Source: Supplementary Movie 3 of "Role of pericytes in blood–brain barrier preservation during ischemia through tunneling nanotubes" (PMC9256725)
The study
The authors co-culture human cells of the blood-brain barrier (astrocytes, brain pericytes, brain endothelial cells) and use live and confocal fluorescence microscopy to study contacts and exchange between cell types, in normal conditions and after stress.

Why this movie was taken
It belongs to the first set, with untreated cells. Human brain pericytes and human astrocytes were stained separately, then seeded together at low density and filmed live within the first 24 h; the exact time after seeding is not stated for this movie. Red is MitoTracker Deep Red, a membrane-potential-dependent dye loaded into the pericytes' mitochondria before mixing. Blue is CellMask Orange, a plasma membrane dye loaded into the astrocytes; with membrane turnover it is taken up into vesicles inside the cell. Unstained parts of cells are not visible. Single panel, 436 frames, about 7.6 s apart if evenly spaced; the printed clock (h:min:s) runs from 0 to about 55 min. Scale bar 25 µm.

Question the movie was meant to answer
How do pericyte-labelled mitochondria behave in the co-culture, and do any pass between pericytes and astrocytes, and if so by what route?

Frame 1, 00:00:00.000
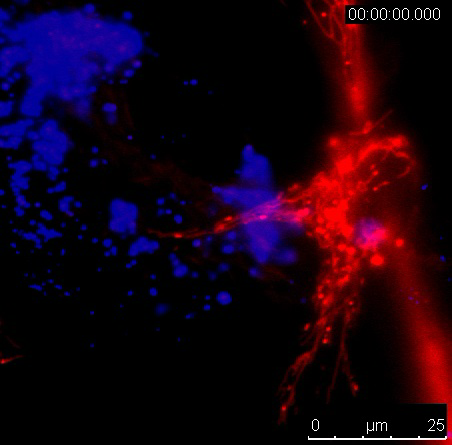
Human brain pericytes and astrocytes are meeting here without the vessel they normally share, where pericytes sit against the endothelium and astrocyte endfeet cover them both. Pericyte mitochondria took up MitoTracker because their inner membranes are polarised. They normally travel on microtubules, dividing and fusing. The experiment asks whether any of them cross into astrocytes, for example through tunnelling nanotubes, at direct contacts or in shed vesicles.

The pericyte is well spread and its mitochondria are polarised: they crowd into a dense central mass, probably around the nucleus, and thin out into threads and beads along branching processes. The rounder ones could be fragmented by stress or simply seen end-on. The neighbouring astrocyte has internalised much of its CellMask, which now fills scattered vesicles and larger clumps, so its true edge is invisible.

The two cells already overlap. One mitochondria-filled pericyte extension, roughly 25 µm long, crosses a large CellMask-labelled patch and continues among astrocyte vesicles. The mixed signal there could mean contact, passage above or below, or mitochondria already inside the astrocyte; one frame cannot decide. Very faint MitoTracker threads form a broad network on both sides of this extension, reaching about 30 µm back to the astrocyte's main vesicle mass. That spread suggests weak dye in the astrocyte's own mitochondria more than a few transferred ones, though a thin pericyte sheet is possible. In other co-cultures MitoTracker Deep Red passes from astrocytes to neurons without mitochondria (PMC13030966). A rounded body carrying both labels lies among the pericyte's mitochondria, its owner unclear.

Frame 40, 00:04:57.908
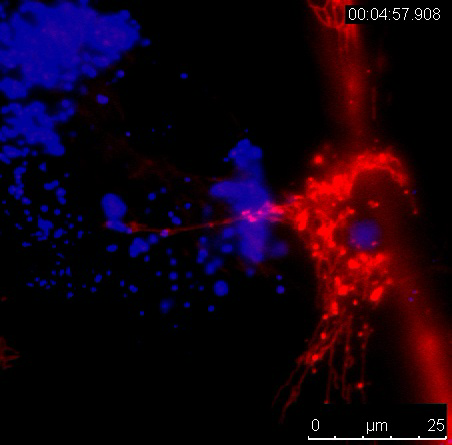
The pericyte is pushing mitochondria further into the astrocyte's territory. The tip of the thread advanced about 8 µm in the first two and a half minutes, reached a large CellMask-labelled clump and then stayed there. About 3 µm/min would suit either slow, interrupted microtubule transport or a growing protrusion carrying its mitochondria; without a pericyte membrane label I can't separate them. Meanwhile the several strands thinned to one fine thread, while bright mitochondrial beads gathered where it crosses the large astrocyte patch, perhaps a narrowing or a docking site. The thread still looks continuous with the pericyte, so this shows close approach, not transfer.

Inside the pericyte, mitochondria cleared from a rounded space, probably the nucleus, and lined up as parallel threads in the lower processes. The rounded double-labelled body lost most of its MitoTracker signal as neighbouring mitochondria moved, so the earlier mixture was probably mostly overlap. Astrocyte vesicles kept shifting, and the clump at the tip rounded up.

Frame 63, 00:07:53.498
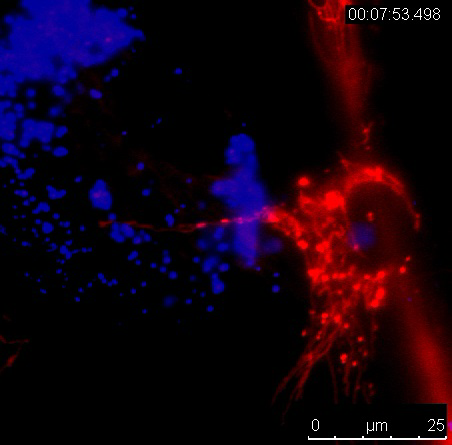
The pericyte is feeding mitochondria along its thin extension rather than lengthening it. Bright MitoTracker beads that had gathered at the large CellMask patch spread outward in single file, and the leading ones now lie several µm beyond it, with most of the advance in about the first minute. The tip barely moved, so organelles are travelling along an existing path, probably by microtubule motors.

Midway, the thread opened a gap of several µm, leaving a stretch of mitochondria isolated toward the tip, but by the end the signal joined up again. This corrects my impression of one continuous thread: it is probably a chain of separate mitochondria in a process or nanotube. The gap alone cannot show that the membrane broke, and transfer remains unproven.

The astrocyte clump moved away from the tip while smaller vesicles stayed beside it, which argues against stable docking there. In the pericyte, mitochondria keep rearranging around the clearer presumed nucleus, while the nearby rounded CellMask body fades, through loss of dye or a change in focus.

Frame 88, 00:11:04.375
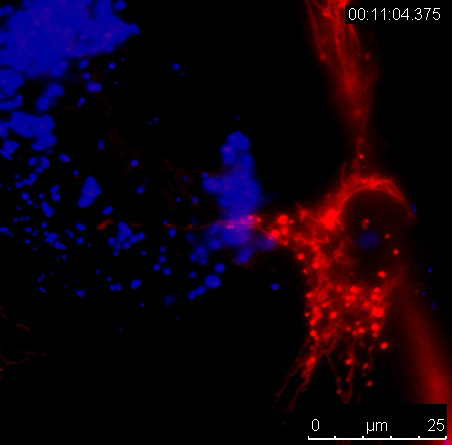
The extension is losing its mitochondria from the middle, leaving a group stranded near the tip. Within the first minute the MitoTracker signal broke again behind the tip. The leading beads no longer lie beyond the CellMask patch, and the signal there shrank to a faint, broken line. They probably travelled back toward the pericyte, so transport here looks bidirectional, not the steady outward feeding I described. Near the end, several beads are again crowded over the patch, perhaps a fresh outward push.

The stranded group spans about 8 µm beside astrocyte vesicles, with its brightest mitochondria bunched at the far end and a fainter tail pointing back to the pericyte. It still holds its dye. It could be pericyte mitochondria handed over to the astrocyte, but an unlabelled or out-of-focus membrane tube may still connect it, so this is a candidate for transfer, not proof.

In the pericyte body, rounded mitochondria are now prominent at the extension's base and below the presumed nucleus, possibly from fission or swelling. Others line the narrow neck toward the opposite process, so the astrocyte-facing extension is not their only route.

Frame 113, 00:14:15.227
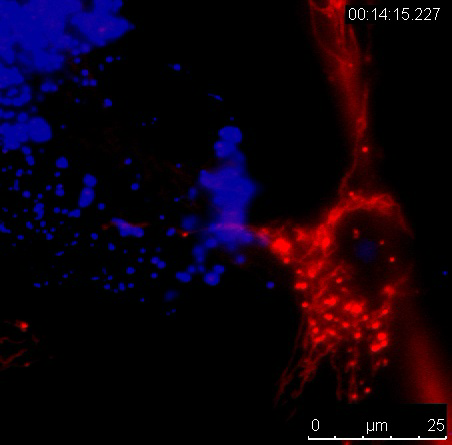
The pericyte sends a small mitochondrial bead along its extension, but most of the crowd stays at the base. In the first minute the beads over the large CellMask patch thinned to a fine line, and one bead appeared about 4 µm beyond it. It then barely moved for two minutes, so transport is brief runs with long pauses, probably as motors detach or mitochondria tether. Several beads drew together into a bright cluster at the extension's base, perhaps held back by its narrow entrance.

The stranded group keeps its length of about 8–9 µm, but its brightest mitochondria shifted about 4 µm back toward the pericyte between 12:30 and 13:15, onto an elongated astrocyte vesicle clump. That shared alignment could mean a common cytoskeletal track inside the astrocyte, or a pericyte tube pressed against it. A gap of roughly 7 µm still separates the group from the paused bead, so it remains only a candidate for transfer.

Elsewhere, bright mitochondria entered a separate labelled process below the astrocyte, probably from another pericyte.

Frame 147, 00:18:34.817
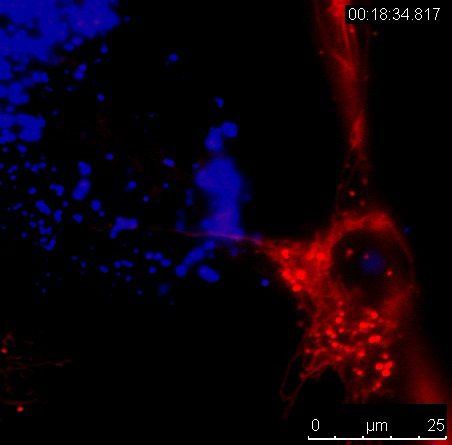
The pericyte's thread and the stranded mitochondria now look like parts of one path, which weakens the case for a completed transfer. The paused bead stayed put for over three minutes, then lost its distinct outline by the end. Meanwhile the stranded group thinned and stretched back toward the pericyte: its near edge advanced about 2 µm by 17 min, and a fine MitoTracker line had closed most of the gap by about 17:45. The gap was therefore filled at least partly from the astrocyte side, as if the group and the thread shared one tube. A faint trace still continues past the clump, so the group probably lay within a pericyte extension, though dimming or a focus change could also hide separate mitochondria.

The extension also straightened as the pericyte's presumed nucleus shifted about 3 µm and the large astrocyte mass moved slightly away. Tension between the adhering cells could explain this, but the film shows no force. At the extension's base, the bright cluster dispersed within about 90 seconds, its beads settling back toward the cell body, so the crowd was a temporary queue that did not enter the astrocyte.

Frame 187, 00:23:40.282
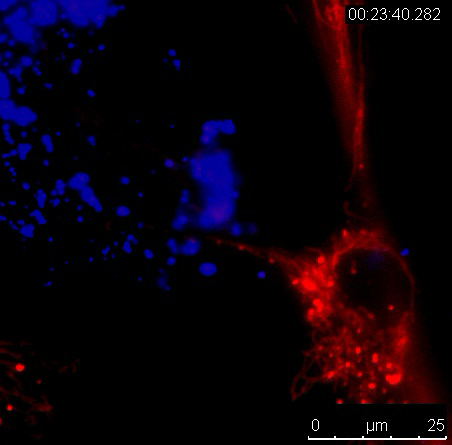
The far part of the pericyte's path in the astrocyte's territory is emptying, while its near part still carries mitochondria outward. The MitoTracker thread broke up and faded from its far end, mainly after about clock 20 min, and its clearly visible end now lies roughly 10 µm nearer the pericyte. Inward transport or retraction would fit, although dimming or a focus change may hide very thin mitochondria: barely detectable traces remain among the vesicles, where the old tip lay. Meanwhile one bead on the surviving stretch moved about 4 µm toward the astrocyte between 21 and 23.5 min, so the path is emptying and refilling at once. The thread no longer overlaps the large astrocyte patch but passes just beside it, so the earlier mixed signal there was probably a process lying over or under the astrocyte, not mitochondria inside it.

The pericyte's presumed nucleus shifted another 4 µm or so from the contact, down the long axis of the cell, while mitochondria packed tightly behind the extension. The pericyte thus appears to be migrating, leaving this extension behind.

The faint MitoTracker network across the astrocyte has nearly faded away, so it was either dimming dye in the astrocyte or material leaving focus.

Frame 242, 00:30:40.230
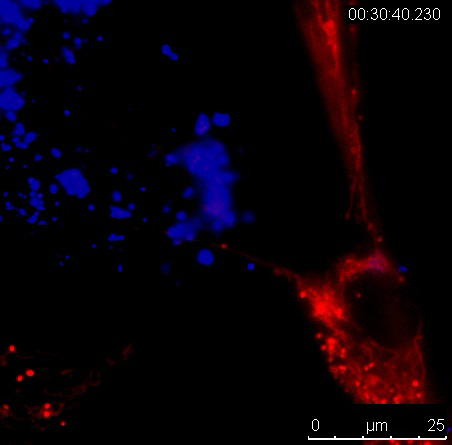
The pericyte body is pulling away from the astrocyte while its extension stays in place, so the link is being drawn into a longer, finer strand. The extension's base moved about 7 µm away, and the cell's lower edge drew in about 8 µm, with its looped mitochondria gone from there within about the first minute. Nanotubes can form when touching cells separate, but a stretched process or retraction fibre would look the same here.

The strand still carries mitochondria outward. One bead crept toward the astrocyte, then from about 27:06 ran roughly 6 µm in 40 seconds, a speed that suits microtubule motors. It joined mitochondria already among the astrocyte vesicles, about 10 µm beyond the earlier visible end. Those had brightened in place from about 26:20, so they had probably stayed on the path while too dim to see clearly. Nearer the pericyte the strand gapped at about 27 min and refilled. The outer signal then dimmed, and another bead apparently advanced about 3 µm outward in the last half-minute. Full retraction of the process is therefore unlikely: mitochondria probably share a surviving path. Transfer remains unproven.

Below the astrocyte, the other presumed pericyte advances mitochondria about 10 µm toward this cell.

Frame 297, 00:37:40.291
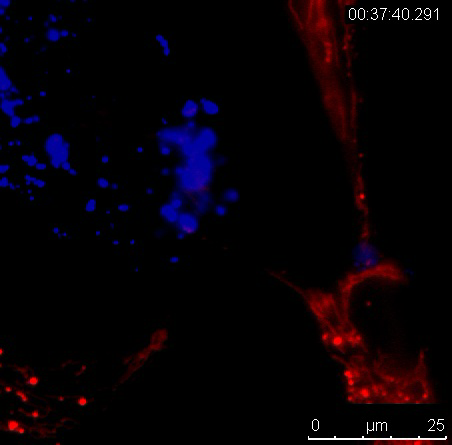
The link between pericyte and astrocyte nearly empties, and the mitochondria left on the astrocyte side begin to move back along it. The strand dimmed by about clock 33 min, broke up, filled again briefly near 35 min, then after 35.5 min shrank to a short stub at the pericyte. The outer mitochondria were not a new arrival: they can be followed beside the lower astrocyte vesicles from about 31 min. They brightened after 34 min, split into two spots by about 34:40 and came together a minute later. They then stretched along the old line, and their brightest part shifted about 5 µm toward the pericyte by 37:10. By the end a small spot overlaps a large CellMask vesicle that had moved up to it.

This overlap is the strongest transfer candidate so far, and uptake into an astrocyte compartment would fit. Movement along the line of the strand instead favours a piece of pericyte process lying over the vesicle. Around 37:30 a bead also appeared beyond the stub, in the gap, so the path was probably not severed. Both cells shifted a few µm apart, the astrocyte's large vesicle mass by about 5 µm, which probably kept stretching it.

In the other presumed pericyte, mitochondria advanced about 7 µm, mostly before 34 min, then broadened into a blunt lobe at the leading end.

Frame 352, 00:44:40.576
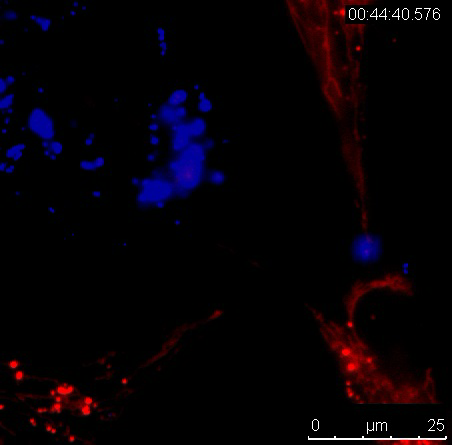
The strongest transfer candidate has failed its test: the MitoTracker-labelled piece was not carried inside the astrocyte vesicle. Within about a minute the vesicle moved off and the piece stayed behind. It then elongated, and by about 39:20 mitochondria formed an almost continuous fine line from beside the vesicles to the stub. A surviving pericyte process or nanotube fits best, so uptake is unlikely. The line then broke into segments, and its far end shifted roughly 6 µm toward the pericyte, while the stub's end drew back about 9 µm as the pericyte body kept withdrawing. Mitochondria that lay among the astrocyte's vesicles are thus probably being returned or pulled back.

The rounded CellMask body brightened again, most sharply near 39:20, as the pericyte's nuclear region slid clear of it. Its earlier fading was therefore probably a focus change or light lost through the overlying cell. It stays at the tip of the upper process while the perinuclear mitochondria move about 3 µm away.

The other presumed pericyte advances mitochondria about 10 µm toward this cell, mostly after 42 min. Its blunt lobe draws out into a fine thread, and rounded mitochondria cluster behind it.

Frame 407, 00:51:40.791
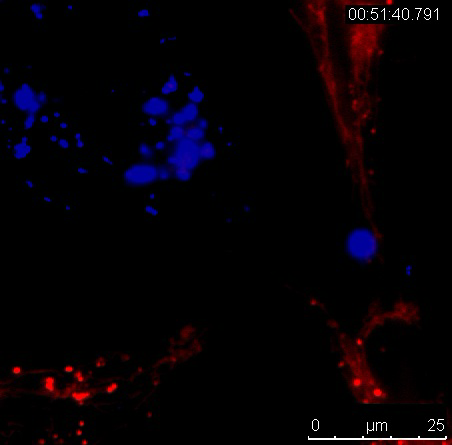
The pericyte keeps pulling back from the astrocyte, and the mitochondria stranded on their old path follow it. The base of the extension moves about 4 µm away and the presumed nucleus about 7 µm. A faint isolated piece midway along the path drifts roughly 6 µm toward the pericyte, so it is probably inside a process that is still attached. The stub shortens until about 50:30, then a bead appears roughly 6 µm farther out, with a faint line reaching toward that piece. The trace near the astrocyte has faded, and no mitochondrion was seen crossing.

A dense MitoTracker-labelled mass enters the top of the upper process, with separate beads ahead of it. It could be another pericyte arriving or mitochondria streaming along this process.

The other presumed pericyte advances its thread 1–2 µm in the first minute, then reverses. Its mitochondria withdraw about 6 µm, round up, and spread into a forked cluster, so its approach was exploratory, probably from tip retraction or inward transport.

The astrocyte loosens its large vesicle clump and splits a smaller one, consistent with normal endosome traffic. One upper vesicle holds a faint MitoTracker spot that moves with it. A similar spot has sat at this end of the clump since filming began, so it was probably not captured during the film; dye uptake or bleed-through could explain it.

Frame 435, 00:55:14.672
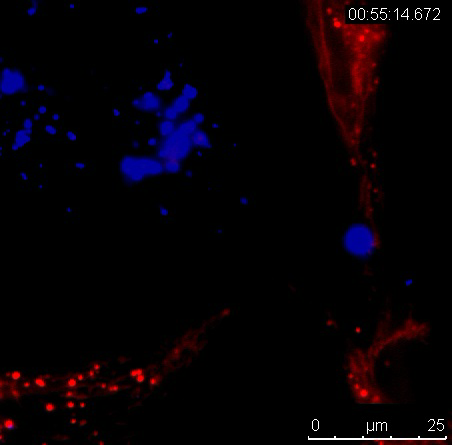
The pericyte and astrocyte part without any mitochondrion visibly crossing. The outer bead on their old path moves about 2 µm toward the astrocyte by 53:30, then seems to turn back, and at the end a bead lies about 7 µm nearer the pericyte. The thread behind it has gone, and only a faint piece persists ahead. The pericyte body draws back a few µm more, leaving another mitochondrion outside its dense network, probably still in the stretched process.

The other presumed pericyte extends mitochondria again, about 7 µm mostly by 54:30, then stalls, so its earlier withdrawal was only a pause.

In the upper process, the dense MitoTracker-labelled mass pushes about 5 µm further down, while the strand beside the rounded CellMask body breaks into beads and gaps. Fission, light stress or a focus change could explain the beads. Near 53 min faint mitochondria line the gap below the body, so this process and the withdrawing pericyte are probably still joined.

In the astrocyte, a large vesicle docks or fuses with a smaller neighbour. Faint MitoTracker signal moves with several vesicles, which makes dye uptake or bleed-through likelier than a captured mitochondrion. Transfer remains unproven in this recording; back-and-forth traffic along pericyte processes is clear.

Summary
Pericytes move polarised mitochondria back and forth along their processes while the cells change position. At first, a mitochondria-filled extension overlapped the astrocyte's CellMask-labelled membrane. Its tip advanced about 8 µm in the first 2.5 min, probably by microtubule transport or protrusion. From about 6 to 19 min, mitochondria ran, paused, queued at the base and left gaps that later refilled. A group near the tip looked stranded at 11 min, but by 18:34 it had stretched back and seemed to belong to the same path.

The pericyte was withdrawing for most of the film. Its presumed nucleus travelled roughly 26 µm between 11 and 55 min, mostly along the cell's own long axis, while the large astrocyte vesicle mass moved about 15 µm away. After about 20 min the far end of the extension emptied, and the link was drawn into a fine strand. It still carried mitochondria: a bead ran 6 µm outward in 40 seconds near 27 min, and bits left beside the astrocyte moved back toward the pericyte after 35:30. Meanwhile another presumed pericyte extended mitochondria over 30 µm toward the first, with pauses and reversals. In the last ten minutes a dense MitoTracker-labelled mass moved down the upper process.

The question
The movie answers this partly. Pericyte mitochondria clearly shuttle in both directions along thin processes that reach the astrocyte's vesicles (0:00, 11:04, 27:40). Passage into the astrocyte is not shown. The stranded group at 11:04 apparently rejoined the thread. The piece overlapping a vesicle at 37:40 stayed behind when the vesicle moved off, lined up with the stub by 39:20, then shifted toward the pericyte. By 55:14 the cells had separated without a visible crossing. A faint MitoTracker network across the astrocyte and faint spots in its vesicles were present from the start, so they may be dye or bleed-through: MitoTracker Deep Red passes from astrocytes to neurons without mitochondria (PMC13030966). A nanotube-like route is plausible, but no membrane connection between the cells is demonstrated. Total MitoTracker signal in the field fell about fivefold, as dye faded or cells left the field or focus, so late, dim transfer could be missed. Transfer before filming is also possible. Transfer between pericytes was not seen either.

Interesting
First, a rounded CellMask-labelled body about 5 µm wide overlaps the pericyte's nuclear region at first. The nucleus then slides past it, and the body ends up beside the upper process. It shifted about 6 µm with the cell and later about 4 µm back, while the nucleus moved far more. So it may be attached to the process or lie under the cell, and capture of astrocyte membrane by the pericyte is a low-confidence guess. Three-dimensional imaging with a pericyte membrane label and lysosome marker would test this.

Second, the other pericyte's mitochondria advance as a blunt lobe, withdraw and advance again. They may fuel an exploratory protrusion. The movement is clear, but its purpose is a guess. Loss of Miro1 empties the cell periphery of mitochondria in other cells (PMC7753203). Labelling actin and membrane, then depleting Miro1, would show whether the protrusion needs them.

Third, mitochondria in the upper process become beads and spheres, some arriving with the mass from above, and the other pericyte also shows many spheres late on. Fission from tension or light stress could explain this. In fibroblasts, illumination of red mitochondrial dyes makes mitochondria bead reversibly (PMC11853634). Confidence is moderate for the rounding, low for its cause. Lower light doses, Drp1 inhibition and controlled stretch would separate these.

